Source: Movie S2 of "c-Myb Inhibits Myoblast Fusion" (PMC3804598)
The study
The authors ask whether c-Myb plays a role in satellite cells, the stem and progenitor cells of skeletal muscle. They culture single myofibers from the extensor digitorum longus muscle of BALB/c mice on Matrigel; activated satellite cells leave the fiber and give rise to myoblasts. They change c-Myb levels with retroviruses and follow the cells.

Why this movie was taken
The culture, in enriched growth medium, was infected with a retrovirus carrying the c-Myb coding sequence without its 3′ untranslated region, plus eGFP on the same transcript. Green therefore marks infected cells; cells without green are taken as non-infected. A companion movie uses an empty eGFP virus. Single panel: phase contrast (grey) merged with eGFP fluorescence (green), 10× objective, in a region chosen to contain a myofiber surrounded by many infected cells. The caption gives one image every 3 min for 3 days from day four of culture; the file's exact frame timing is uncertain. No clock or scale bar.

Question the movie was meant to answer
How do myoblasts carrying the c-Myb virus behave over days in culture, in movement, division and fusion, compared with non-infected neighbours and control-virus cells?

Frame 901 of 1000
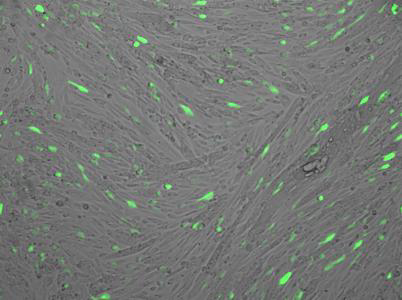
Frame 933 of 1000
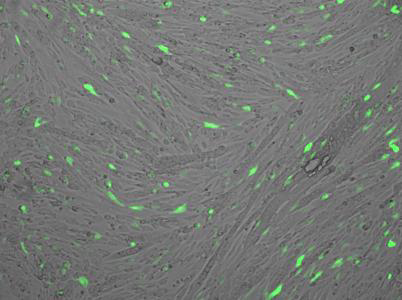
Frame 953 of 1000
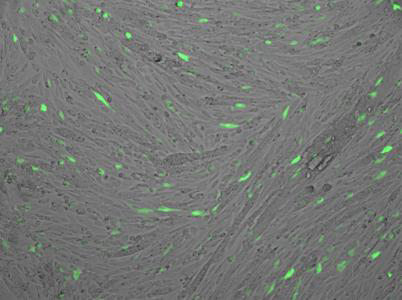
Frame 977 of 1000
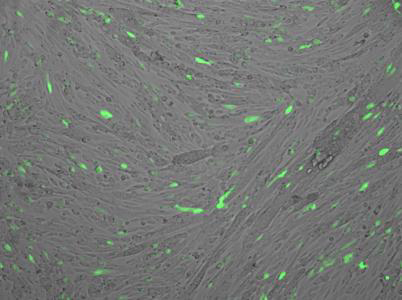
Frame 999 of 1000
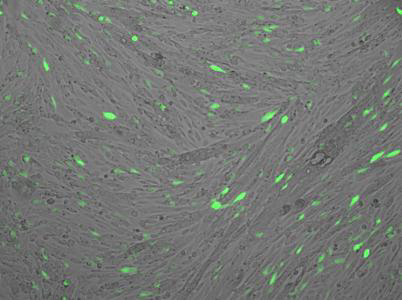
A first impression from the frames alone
The emptied fiber shaft becomes dark, granular and sharply bounded again late in the movie, as if cells were refilling the sleeve. Seen: the shaft clears and loses its outline by about frames 799-901. By about 941-953 a dark granular column with a nearly straight edge lies behind the tip vacuoles, and it persists to 999 with a dim infected cell on or in it. Two dark bodies without eGFP appear beside its tip end at about the same time. The notes describe collapse but not this return. Inference: non-infected cells may have entered an emptied basal lamina sleeve and be compacting or fusing there, a possible in vitro counterpart of repair inside ghost fibers. Further contraction of fiber remnants, dead-cell debris or cells piled on top could look the same.

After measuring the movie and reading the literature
Dying muscle fiber darkens again near its tip
In one movie (1 of 1 faded fiber), a short dark, granular, sharp-edged column reappears just behind the tip of a dying muscle fiber; what makes it is untested, shortening of unlabelled muscle tissue along the old fiber is the likeliest cause, and nothing shows cells refilling an emptied sheath.

The tests that would settle what this is cannot be run: nothing labels nuclei, membranes or the basal lamina, and there is one fiber and one event. A motion test that could be run did not single out my preferred cause.

What is seen is real but small. The fiber fades over most of the movie. Just behind its last vacuoles, contrast fell to -6.4 by frames 875-899 and returned to -13.6 by 925-949, and held. One edge sharpened about two-fold and the column widened to about 26 px. Only a fraction of 0.0004 of about 2,750 other sites changed as much; brightness was steady and the vacuoles stayed crisp. The first reader's wording is too wide: 1 of 3 shaft segments returned, the next stayed level and the far one kept fading, and the shaft had never fully cleared.

Refilling of an empty sleeve is not supported. No cell is seen entering; of the two dark bodies without green, none enters and both drift away. The column passes the old fiber outline on one side, which filling alone would not predict, though a soft sleeve could bulge. It stays possible at about 0.1.

The likeliest cause, at about 0.45, is that unlabelled muscle tissue along the old fiber shortens and thickens. One myotube-like structure in the same field does this in the same period, from 76 to 39 px long and from -6.6 to -9.8 in contrast. One body beside the control fiber also draws together and darkens, but it is faintly green, star-shaped and gone by about frame 800, a weak analogue. Against this reading, the column and the next stretch of shaft converge by only a few pixels while darkening; the vacuoles and that next stretch had moved more beforehand; and the flanks shift as much. That is too little motion to explain a more than two-fold rise in darkness. Darkness was not conserved in the comparison structure either. Remnant contraction alone (0.2) and cells growing over the shaft (0.17) remain open.

The paper does not report the event, but says fibers contract and collapse and new myotubes can fuse with the parental fiber, and shows a collapsed day-7 fiber packed with nuclei. Figure 2, from these movies, plots only migration. Myotubes in c-Myb cultures lack eGFP, consistent with a column without green. Rebuilding inside a preserved basement membrane is established in vivo. The control movie shows no return but ends too early to count firmly. What is left as new is the time course of one local re-darkening, cause unknown.

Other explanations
A. Remnant contraction alone (0.2). For: vacuoles reshape and shift. Against: small shift, motion before darkening, outline past the old one, s 80-110 not lightening in step.
B. Cells or tissue growing over or beside the shaft, or debris (0.17). For: dense culture, outline past the old one on one side, green cell over it. Against: straight edge kept about 75 frames, texture mostly in register (correlation 0.58-0.71).
C. Non-infected cells refill an emptied sleeve (0.1). For: position, granules, edge; not excluded. Against: 0 cells seen entering, 0 of 2 dark bodies enter, no sleeve shown, 1 of 3 segments returns, outline exceeds the old one (a soft sleeve could bulge).
D. Focus, lamp or display (0.02). Against: checks.
Something else: about 0.06.

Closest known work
Nearest opened: PMC3804598 (source): same culture; fiber collapse, nuclei-packed remnant, myotubes fusing with the parental fiber. Left as new: only the time course of one local re-darkening.
PMC5688812 (opened at passages): human muscle in vivo; myotubes form inside the preserved basement membrane, with empty tubes reviewed. Same as the first reader's inference; differs in being stained, in vivo and with macrophages.
PMC3157006 (opened at passages): time-lapse of satellite cells on cultured fibers; nothing on emptied fibers in the passages read.
PMC5813369 (opened at passages): myoblasts fusing with C2C12 myotubes; no remnants.
Searches, titles and abstracts only, gave no title or opening describing the same event.

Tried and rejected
- Artefact: rejected.
- Whole-shaft return: rejected, 1 of 3 segments.
- Transfer of darkness from the distal shaft: not established, its fading began earlier.
- Subpixel axial motion as proof of contraction: did not single out the column or the darkening period. My earlier 8 px drift came from whole-pixel steps and is withdrawn; the subpixel total at s 52-85 is 2.2 + 2.6 + 1.2 px over 785-997.
- Conservation of darkness in the central structure: failed.
- Blob census as a count of contracted bodies: it mixes cells, vacuoles and debris, not usable.
- Dark bodies entering the column: 0 of 2.
- S3 repeat: none, weak; S1 not testable.

